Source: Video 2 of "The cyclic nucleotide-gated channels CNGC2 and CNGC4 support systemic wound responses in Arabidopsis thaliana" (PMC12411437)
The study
The authors wound a leaf or the main root of Arabidopsis plants and measure calcium changes and defence gene expression in other parts of the plant, comparing wild type with mutants in the cyclic nucleotide-gated channel (CNGC) family of ion channels.

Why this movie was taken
It is the wild-type (Col-0) reference for root wounding. A whole plant, about 2 weeks old and grown on gel medium, expresses the calcium sensor GCaMP3 throughout (35S promoter; green, brighter when calcium rises; colour bar at upper right). The main root is crushed with tweezers. Single panel, widefield fluorescence on a Zeiss AxioZoom, showing the rosette leaves and roots. One image every 2 s; printed clock runs from 00:00 to 04:58 (min:s). The methods say recording starts 1 min before wounding, but the time of wounding is not marked in the two frames seen. Scale bar 1000 µm.

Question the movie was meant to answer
Does calcium change in the root and in the leaves after the main root is wounded, and if so where, when and for how long?

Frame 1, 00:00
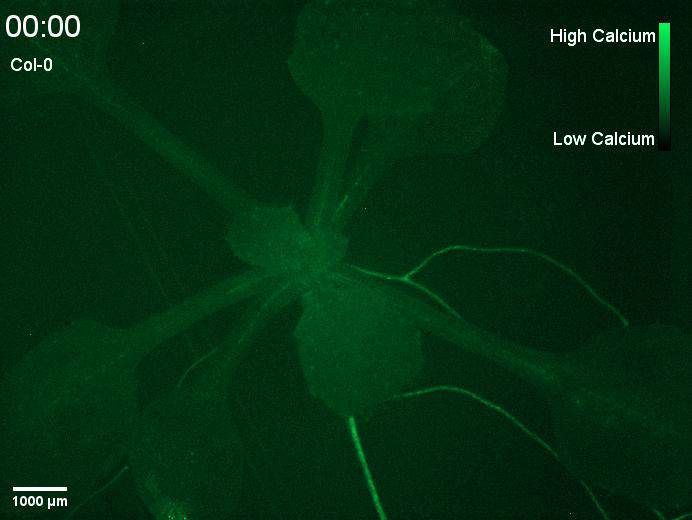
The plant is at rest, with shoot and root joined through one vascular system: petioles converge on the rosette centre, and a thick root, probably the main one, emerges from beneath a young leaf with thinner lateral roots nearby. Its cells normally hold cytosolic calcium near 100 nM, while pumps and exchangers keep the wall space and vacuole thousands of times richer, so opening channels lets calcium flood in within seconds. GCaMP3 reports that rise, because calcium-bound calmodulin in the sensor restores GFP fluorescence.

Crushing the root will break cells open and spill their contents. In wounded leaves, other work shows that released glutamate and pressure changes in the vasculature help spread calcium waves, with glutamate receptor-like channels required. The experiment asks whether a root wound also raises calcium in distant leaves; the CNGC mutants then test whether those channels contribute.

For now, blades and petioles are uniformly dim, with no front spreading along veins. The brighter roots need not hold more calcium: GCaMP3 brightness also depends on sensor amount, and roots lack the chlorophyll that absorbs light in leaves. A speckled bright patch at one older leaf's tip could be a local calcium rise or autofluorescence; one frame cannot tell. Later changes must be judged against each organ's own baseline.

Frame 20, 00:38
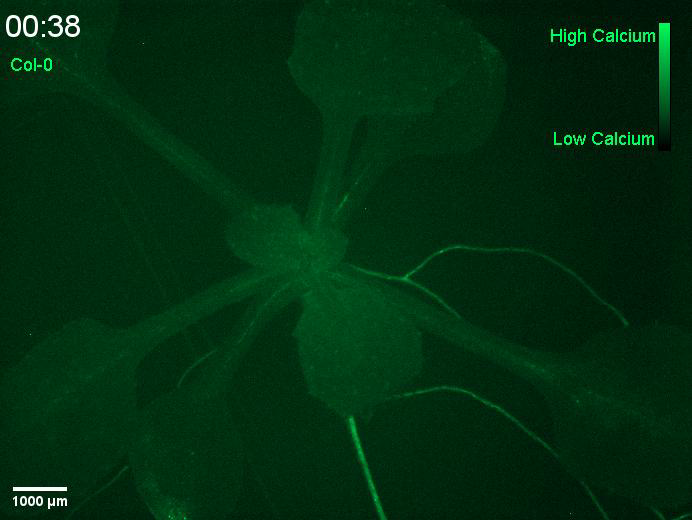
The plant stays at rest: over these 38 s neither the blades, the petioles nor the visible roots show a lasting GCaMP3 change, and no front moves along a vein or root. This fits the methods, which put the crush at about 1 min. Resting here probably means a balance, with calcium pumps and exchangers removing the ion from the cytosol as fast as it leaks in. The quiet stretch gives each organ its own reference level, and shows that illumination and handling so far have not set off a plant-wide response. Brief rises in single cells could still be missed at this magnification.

The speckled patch at the older leaf's tip keeps its place and brightness. Wound-type calcium rises in leaves usually spread or fade within a minute or two, so this steadiness favours autofluorescence or locally high sensor signal, though a sustained local elevation is not excluded. The roots likewise stay steadily brighter than the leaves, as a standing difference in sensor signal would predict.

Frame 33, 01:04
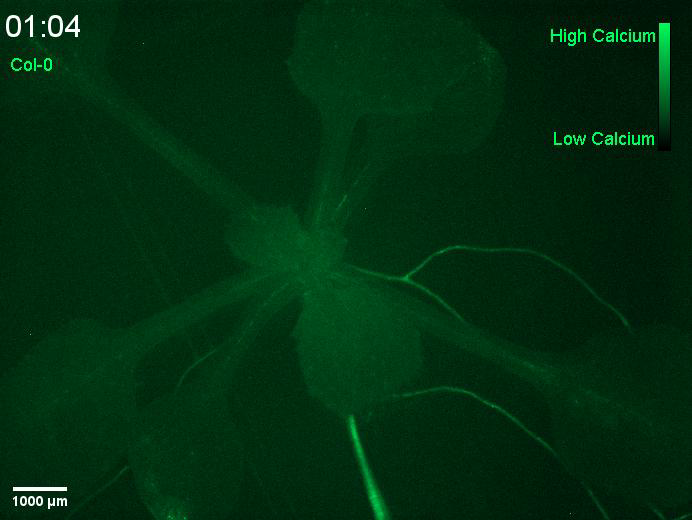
The main root has probably just been crushed, and its cells are starting to raise calcium. It is steady through 00:56, bends and looks broader at 01:00, and by 01:04 has straightened and is brighter in GCaMP3, most clearly toward the bottom of the view. The tweezers are not visible, so the crush was probably at or just beyond that edge. Bending and refocusing may explain some of the broadening, but blur alone would dim the root, so a real calcium rise is likely.

Rupture and sudden pressure loss probably let calcium into surviving cells near the wound within seconds, through stretch-activated channels and channels opened by spilled contents such as glutamate. Whether CNGCs take part cannot be told from wild type alone.

The rosette centre, petioles and blades stay near baseline, and the other roots show no clear rise. The early response is therefore confined to the main root, with no sign yet of calcium rising in the shoot.

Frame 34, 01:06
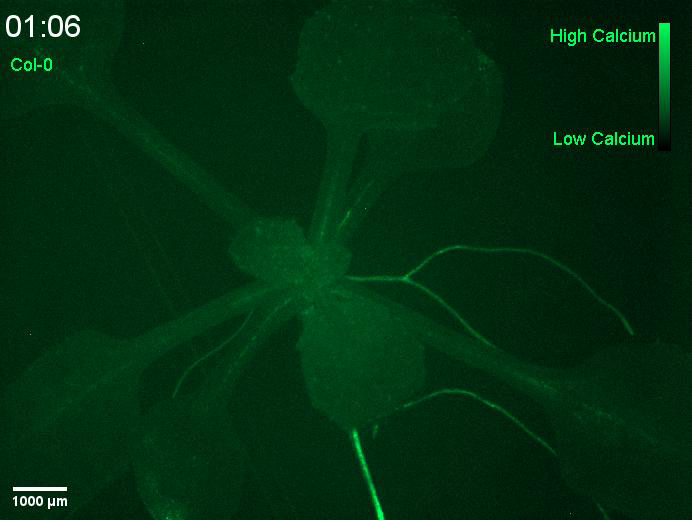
The crush is mechanically tugging the whole plant, but the shoot has not clearly raised its calcium. In 2 s the rosette and petioles shift about 0.2 to 0.3 mm toward the main root, while the branching lateral root, probably held by the gel, keeps its fork in place. The stiff root and hypocotyl probably carry the pull to the leaf bases, a mechanical stimulus that could itself open stretch-activated channels, so pulling and wound signals may be hard to separate.

Streaks along several petioles, probably over veins, look stronger. Because leaf margins and lateral roots sharpened at the same time, better focus explains this more simply than calcium entering the vasculature, and the blades stay near baseline.

The main root has returned to its width before the crush, so the broadening at 01:04 was movement and blur. At that same width its GCaMP3 signal above background is about 60% higher than at rest. Refocusing cannot easily do this to a root that was already sharp, so calcium near the wound has very probably risen.

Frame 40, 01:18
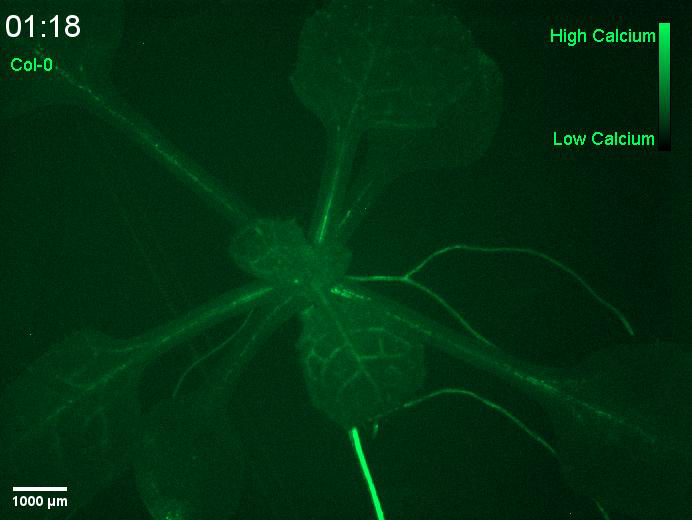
The wound signal has now entered the shoot: cells along the veins raise calcium within about 15 s of the probable crush, while the tissue between veins stays near baseline. Petiole bases near the rosette centre brighten first, by 01:10 to 01:12. The young leaf's midrib follows by 01:14, then its side veins, and by 01:18 its vein network, faint loops in the smallest leaf and the main veins of several older leaves. The leaves stay in place as the signal spreads outward, so refocusing cannot explain it. The steady main root also brightens further, which supports a real calcium rise there.

Along the petioles the front covers 2 to 4 mm in about 4 s, roughly 0.5 to 1 mm/s, at the fast end of published vascular waves (PMC9586480). Glutamate diffusing as measured in that work would need over an hour for 1 mm, so pressure change or bulk flow in the xylem probably carries the signal, with released glutamate possibly opening channels in cells beside the vessels. Widefield imaging cannot say whether these are phloem or xylem-contact cells. The lateral root that seems to join the main root beneath the young leaf may just be starting to brighten; the long free lateral root stays at rest.

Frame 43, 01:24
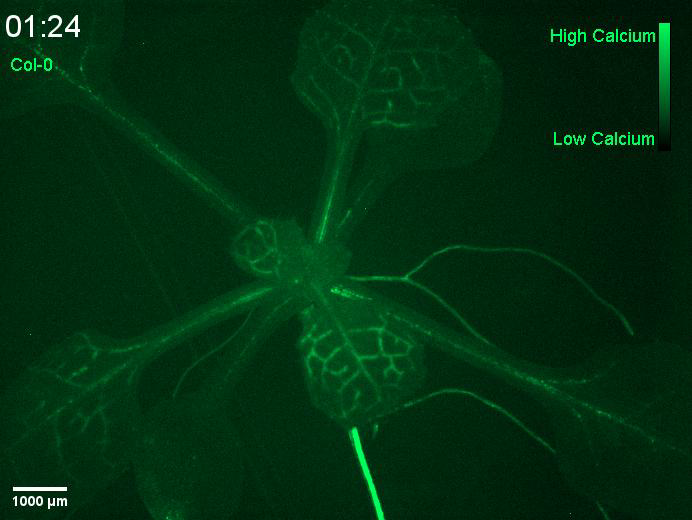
The calcium response is moving from the main veins into the finer veins of several leaves, while most tissue between them stays near baseline. In the young leaf, side veins and their cross-links brighten steadily, ending up brighter than the midrib. The smallest leaf at the rosette centre, whose loops were already faint at 01:18, now shows them complete. The large leaf opposite the main root lags: its side veins and separate short veinlets emerge from about 01:20 and are still weak. Older leaves extend the response into side branches.

In the large leaf, separate vein segments brighten almost together, with dim gaps between them. This fits a fast signal carried inside the vessels, which triggers calcium entry where it reaches responsive cells, better than a strictly cell-to-cell relay. Fine veins may respond strongly because sap leaves the xylem there, although a midrib's deeper position could also hide its signal.

The older leaf with the speckled tip shows no vein network, perhaps because its vascular link to the wounded root is weaker. The lateral root nearest the main root brightens by roughly a fifth without moving or blurring, so the signal probably enters attached roots weakly as well.

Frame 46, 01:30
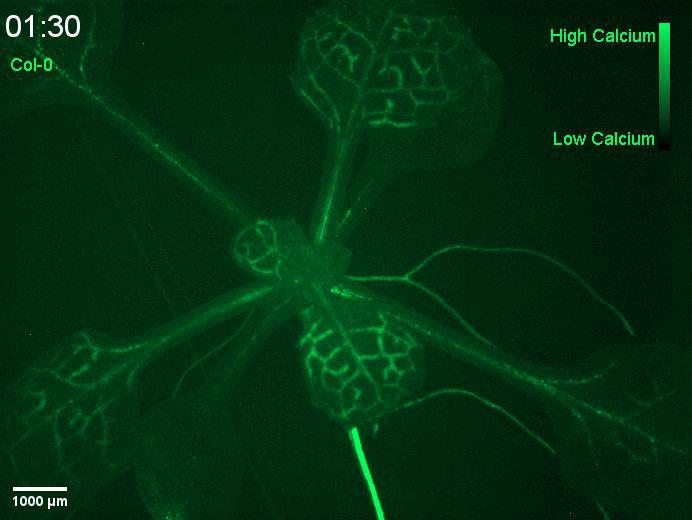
Calcium is still rising in the leaf vasculature, now in the finest and most distal veins. In the large leaf opposite the main root, loops on both sides of the midrib join up toward the tip, and short veinlets brighten inside them. The two older leaves flanking the young leaf gain side branches far out in the blade, clearest by 01:28 to 01:30, while the young leaf's network fills in toward its tip.

Many of the gaps between vein segments have closed, so some were probably late responses rather than unresponsive cells. These delays could reflect weaker or later delivery through narrow vessels, or slower calcium entry. Veins lit earlier have not clearly faded, so entry there still roughly keeps pace with removal.

The tissue between veins stays near baseline: the trigger may not yet have left the veins in effective amounts, or mesophyll may be less sensitive. The speckled-tip leaf still shows no clear response. The lateral roots near their attachment stay modestly raised, while the outer part of the long lateral root does not change. The main root is at its brightest, and its centre has reached the display limit, hiding any further change there.

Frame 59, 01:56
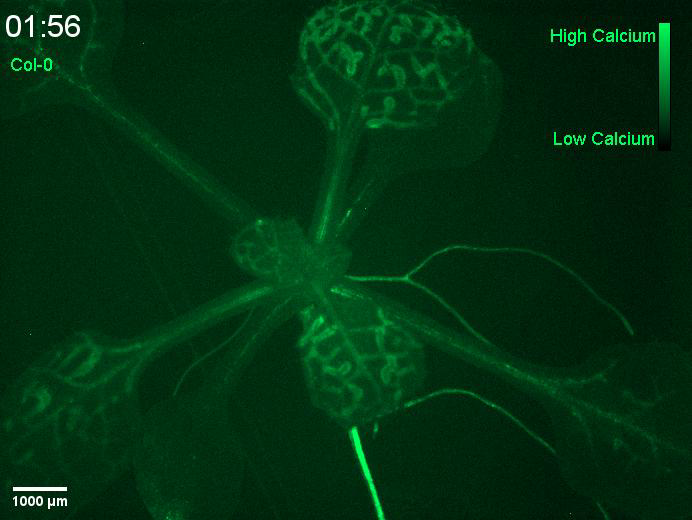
The leaf response is passing its peak, with recovery in some leaves overlapping continued spread in others. The smallest leaf's vein loops peak near 01:36 and have lost about half of their rise by 01:56, a transient of roughly half a minute at half height. The young leaf's veins and the distal veins of the two flanking older leaves also fade after about 01:38 to 01:42, so calcium removal by pumps and exchangers now probably outpaces entry there. The large leaf lags: it recruits veins toward its tip and margin and peaks only at about 01:48.

As thin veins dim, many become broader, softer bands, especially in the large and young leaves. The roots stay sharp, making defocus unlikely; calcium is probably rising in cells beside the veins, perhaps bundle sheath or nearby mesophyll. This spread covers only tens of micrometres in about 20 s, far slower than the vascular front, and fits local diffusion of a trigger or cell-to-cell relay.

The main root peaked at about 01:32 and has begun to recover, though it is still far above rest. The attached lateral roots stay modestly raised; the speckled-tip leaf shows no clear response.

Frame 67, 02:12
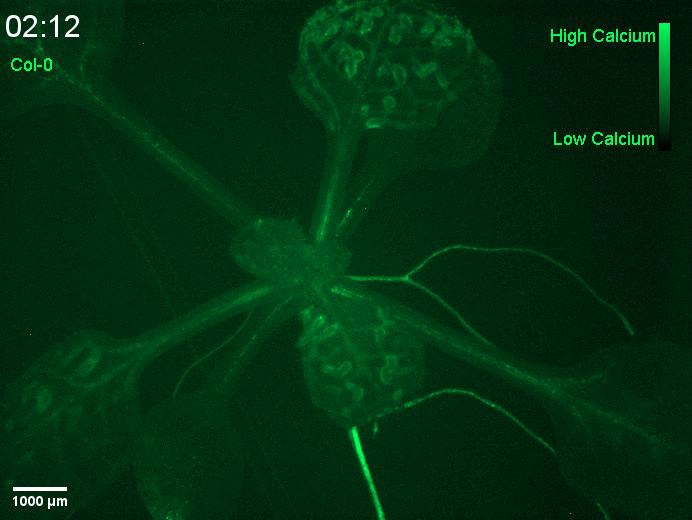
Calcium is now falling across most of the leaf vasculature, and the cells beside the veins are the last to hold it. The smallest leaf keeps only faint traces of its vein loops. The young leaf's midrib and cross-links fade steadily, as do the veins of the two flanking older leaves. The large leaf's connected network breaks into separate patches.

In the young and large leaves, several short bands, probably around fine or free-ending veinlets, become hollow: their centres dim while their edges stay raised. This supports the earlier idea of a slow outward spread, with cells nearest the vein recovering first as their neighbours stay active. Around one young-leaf veinlet the edges lie about 60 µm out by 02:04, an average of about 2 µm/s. That fits a trigger such as glutamate diffusing through the walls, or cell-to-cell relay, with pumps and exchangers clearing calcium behind it.

The main root remains brighter than the leaves, but about half of its remaining rise is lost between 01:56 and 02:12. Calcium near the wound is therefore recovering at about the same pace as in the young leaf's veins. The attached lateral roots stay about a fifth above their level before the wave.

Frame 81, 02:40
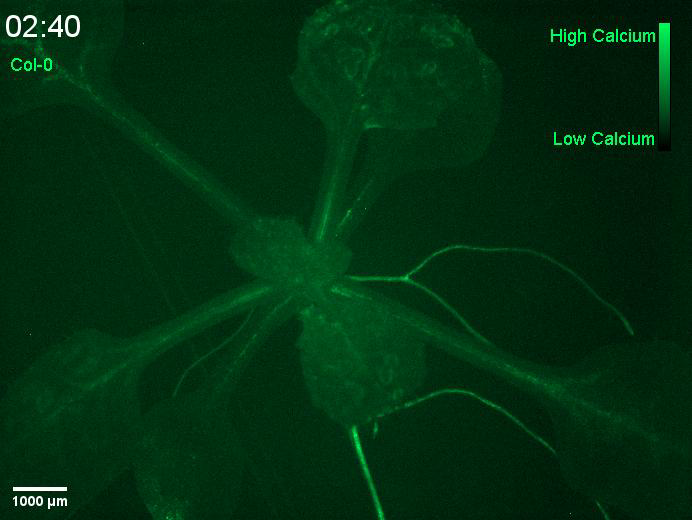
Most leaf tissue has almost returned to resting calcium, about 90 s after the first petiole bases responded, and the outward spread from the veins is dying out. Through about 02:26, the bands around veinlets in the young and large leaves lose their centres and become thin rings. These rings then fade with little further widening, leaving a few in the young leaf, the large leaf and the flanking older leaf. Most of the tissue between veins never visibly responds. A diffusing trigger that is diluted or taken up until it falls below threshold would explain this, as would a relay that fails to regenerate itself; in other work such waves also slow as they leave the veins, as diffusion predicts (PMC9586480).

Meanwhile the main veins begin a second, slower rise. The midrib of the older leaf on the side of the long lateral roots dims until about 02:10 and then brightens, and the large leaf's midrib strengthens from about 02:20 to 02:30 while the surrounding bands fade. The petioles also stay brighter than just before the wave, so calcium there has probably not fully recovered.

The main root has lost about nine tenths of its rise. The attached lateral roots remain about a fifth to a quarter brighter than before the wave, with no blur or shift.

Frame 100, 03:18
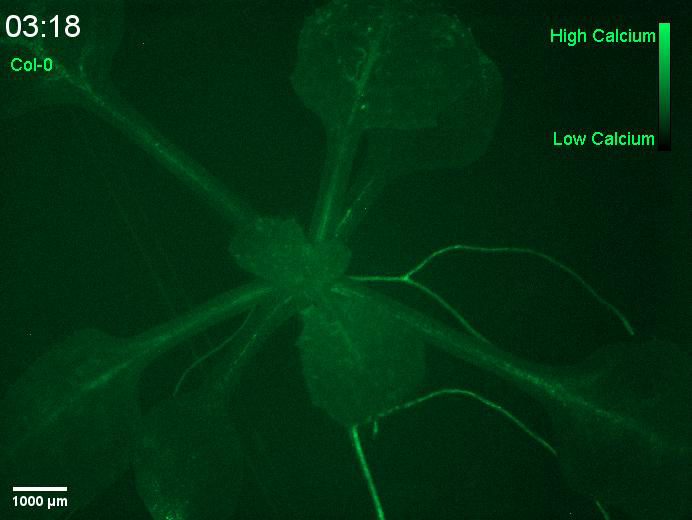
The first leaf response has nearly ended, and the main veins are carrying the second, slower calcium rise. Most of the rings around veinlets fade by about 03:00, leaving only remnants near the large leaf's tip, as expected if the outward trigger has fallen below threshold. The large leaf's midrib, already strengthening, reaches a plateau by about 03:00, joined by a short hooked side vein. The midribs of the two older leaves flanking the young leaf climb back by 03:18 to match or exceed their first peak, and the young leaf's midrib starts to stand out again. The rise is therefore weak only compared with the fine-vein network.

The leaves and lateral roots hold still and stay equally sharp, so refocusing is unlikely, and fading of surrounding tissue would not raise the midribs themselves. A slower second signal from the wound, or channels recovering enough to reopen, could cause this. So could the first trigger seeping outward through the thick midrib and reaching outer cells late.

The main root is back at its starting brightness by 03:18. The attached lateral roots, which peak at about 02:50, stay roughly a fifth above their earlier level, while the speckled tip barely changes.

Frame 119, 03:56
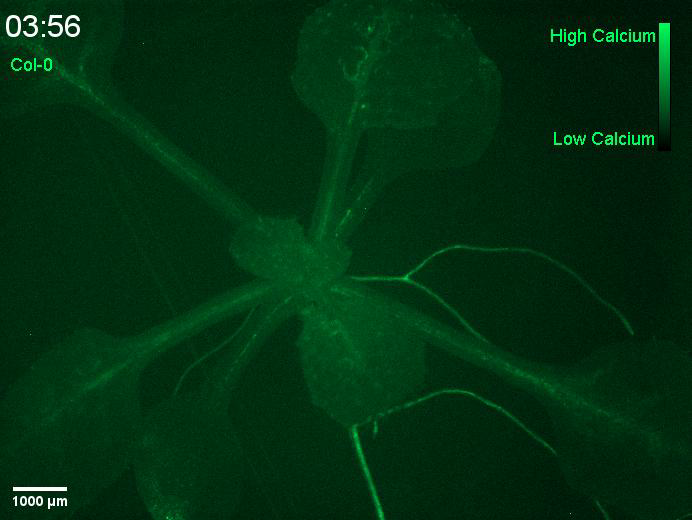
The second calcium rise persists, and it repeats the earlier sequence of vein first and neighbouring cells later, but stays close to the main veins. In the young leaf, the midrib strengthens to about 03:30, then its thin line softens into a broader, patchy band by 03:44 to 03:56. In the large leaf, the midrib holds its brightness while its edges blur, and cells around the hooked side vein and beside the upper midrib go on brightening. The midribs of the two flanking older leaves stay at a plateau. The still leaf outlines argue against refocusing.

A trigger is probably diffusing or being relayed outward from the main veins, now over about 100 µm in the large leaf. The fine veins that responded strongly the first time remain near rest: the second trigger may be weaker, or those cells may still be refractory. A delay of roughly 70 to 100 s between the crush and the start of this rise suggests slower delivery, renewed release, or slow seepage through the thick midrib; wild type alone cannot separate these.

The main root stays at its starting level. The attached lateral roots are drifting slowly back toward theirs.

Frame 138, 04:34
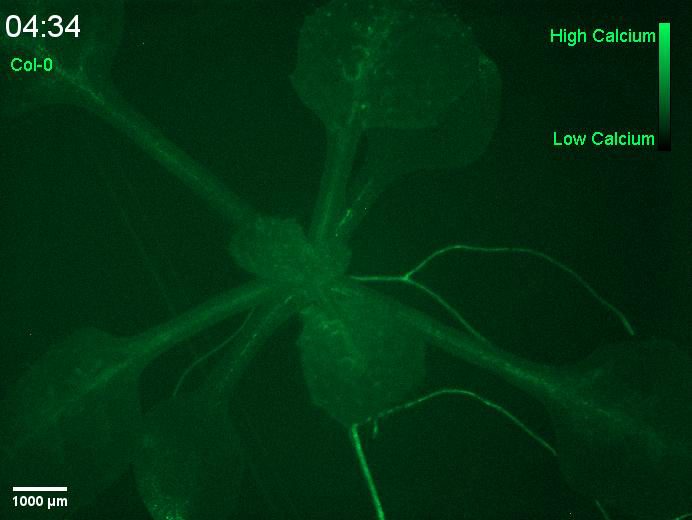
The second calcium rise is being held rather than clearly subsiding. In the large leaf, cells beside the midrib reach their highest level of this phase at about 04:10 and stay close to it at 04:34, while the signal around the hooked side vein softens as it widens. The young leaf keeps a broad, broken band beside its midrib, strongest toward the leaf base, which brightens slightly. The midribs of the two older leaves flanking it stay raised, with a small decline in the one on the side of the long lateral roots. Cells next to the main veins are probably still admitting calcium, with entry and removal nearly balanced.

No fine-vein network lights up again, so the second response stays close to the main veins. Unlike the first, which was over in about 90 s, this one has already lasted about two minutes. A weak but sustained trigger, diluted or taken up near the vein, would explain both its reach and its length, as would channels still refractory farther out.

The petioles stay brighter than before the wave. The main root changes little, and the attached lateral roots have returned most of the way to their earlier level.

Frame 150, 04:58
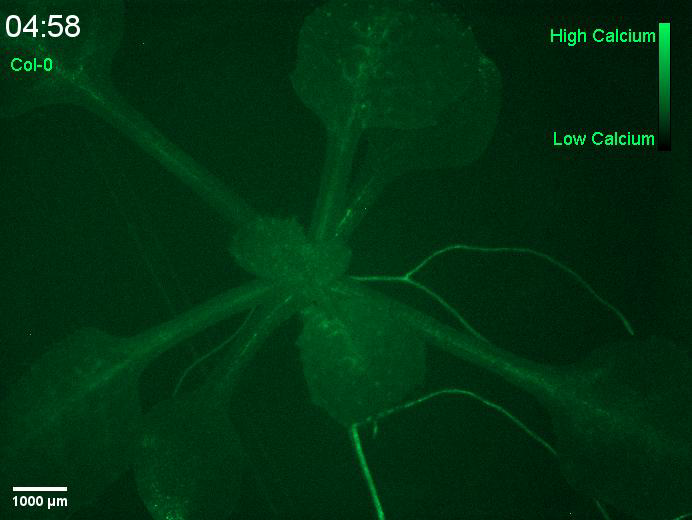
The plant has not fully returned to rest: the fine-vein wave is long over, but cells along the main veins still hold raised calcium when recording ends. The young leaf's band beside its midrib is as bright as at any time in the second phase, most of all near the leaf base, without spreading farther into the blade. In the large leaf the patches beside the midrib have lost only about a fifth of their second rise, and the midribs of the flanking older leaves remain well above their level before the wave. Cells there are probably still admitting a little calcium or clearing it slowly. The second phase has now lasted well over two minutes, and its end lies beyond the movie.

The margin of the speckled-tip leaf looks slightly clearer, but the empty gel has brightened a little too, so this is too weak to call a response. The main root holds near its starting level and the lateral roots have nearly returned to theirs.

Overall, wild type answers the root wound with a transient rise near the crush, a fast vein-first wave in most visible leaves, a small rise in attached lateral roots, and a slow, sustained rise along main veins. Whether CNGCs carry any of this requires the mutants.

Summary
A wounded root can alert leaves through the vessels that join them, and GCaMP3 reports where cytosolic calcium rises. The plant stayed at rest for about a minute. The crush, probably just out of view, moved the plant at about 01:00 to 01:06, and the main root brightened. Calcium rose at petiole bases by 01:10 to 01:12, in main veins by 01:18 and in fine veins by 01:30. The front ran along petioles at roughly 0.5 to 1 mm/s, which suggests pressure or bulk flow in the xylem, with a released trigger such as glutamate probably opening channels near the vessels. From about 01:38 veins began recovering while neighbouring cells responded, forming bands and then rings that mostly faded by 03:00; pumps and exchangers presumably cleared the calcium. A second, slower rise along main veins began between about 02:10 and 02:40 and had not ended at 04:58. The main root peaked near 01:32 and was back near its starting brightness by 03:18.

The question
Calcium changes in both root and leaves, so the movie answers yes for both, with limits. The main root is about 60% brighter at 01:06 than at rest, at its original width, peaks near 01:32 and recovers by 03:18, a rise of roughly two minutes. Its first seconds are blurred by movement, its peak exceeds the display range, and neither the crush site nor most of the root is visible. Lateral roots near their attachment rise by about a quarter, from about 01:15 to 01:30, peak near 02:50 and fall back by the end; the outer part of the long lateral root does not respond. Leaves are quiet at 01:06, respond in veins from 01:10 to 01:18, peak between 01:36 and 01:48 and mostly recover by 02:40. The slow midrib response lasts more than two minutes. This is one plant, without an unwounded control.

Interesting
First, two leaves lack a clear vein response at 01:56: the speckled-tip leaf and the one partly beneath the large leaf. They lie opposite each other and may be cotyledons, less well connected to the wounded root or less sensitive. Overlap could hide some signal, so confidence is low to moderate. Tracking leaf age and following xylem dye from the root would test this.

Second, fine-vein signals become bands, then rings that stop early. The spread, about 60 µm by 02:04 around one veinlet and then slower, fits diffusion; published waves leaving veins slow in the same way and follow released glutamate (PMC9586480). The paper's close-up of another wild-type leaf shows the same widening. I am confident of the pattern, less so of why it stops: a diluted trigger or a failing relay. Confocal imaging with tissue markers, a glutamate sensor and local glutamate application could separate these.

Third, the second rise stays near main veins and is sustained. In the two older leaves flanking the young leaf, it matches or exceeds the midrib's first peak. It could be a slower signal, the first trigger seeping late through the thick midrib, or a response limited because fine-vein cells are still refractory. I am fairly confident it is real. Longer recordings, repeated plants, paired crushes at varied intervals, and cutting the root from the shoot between the two rises would test it.

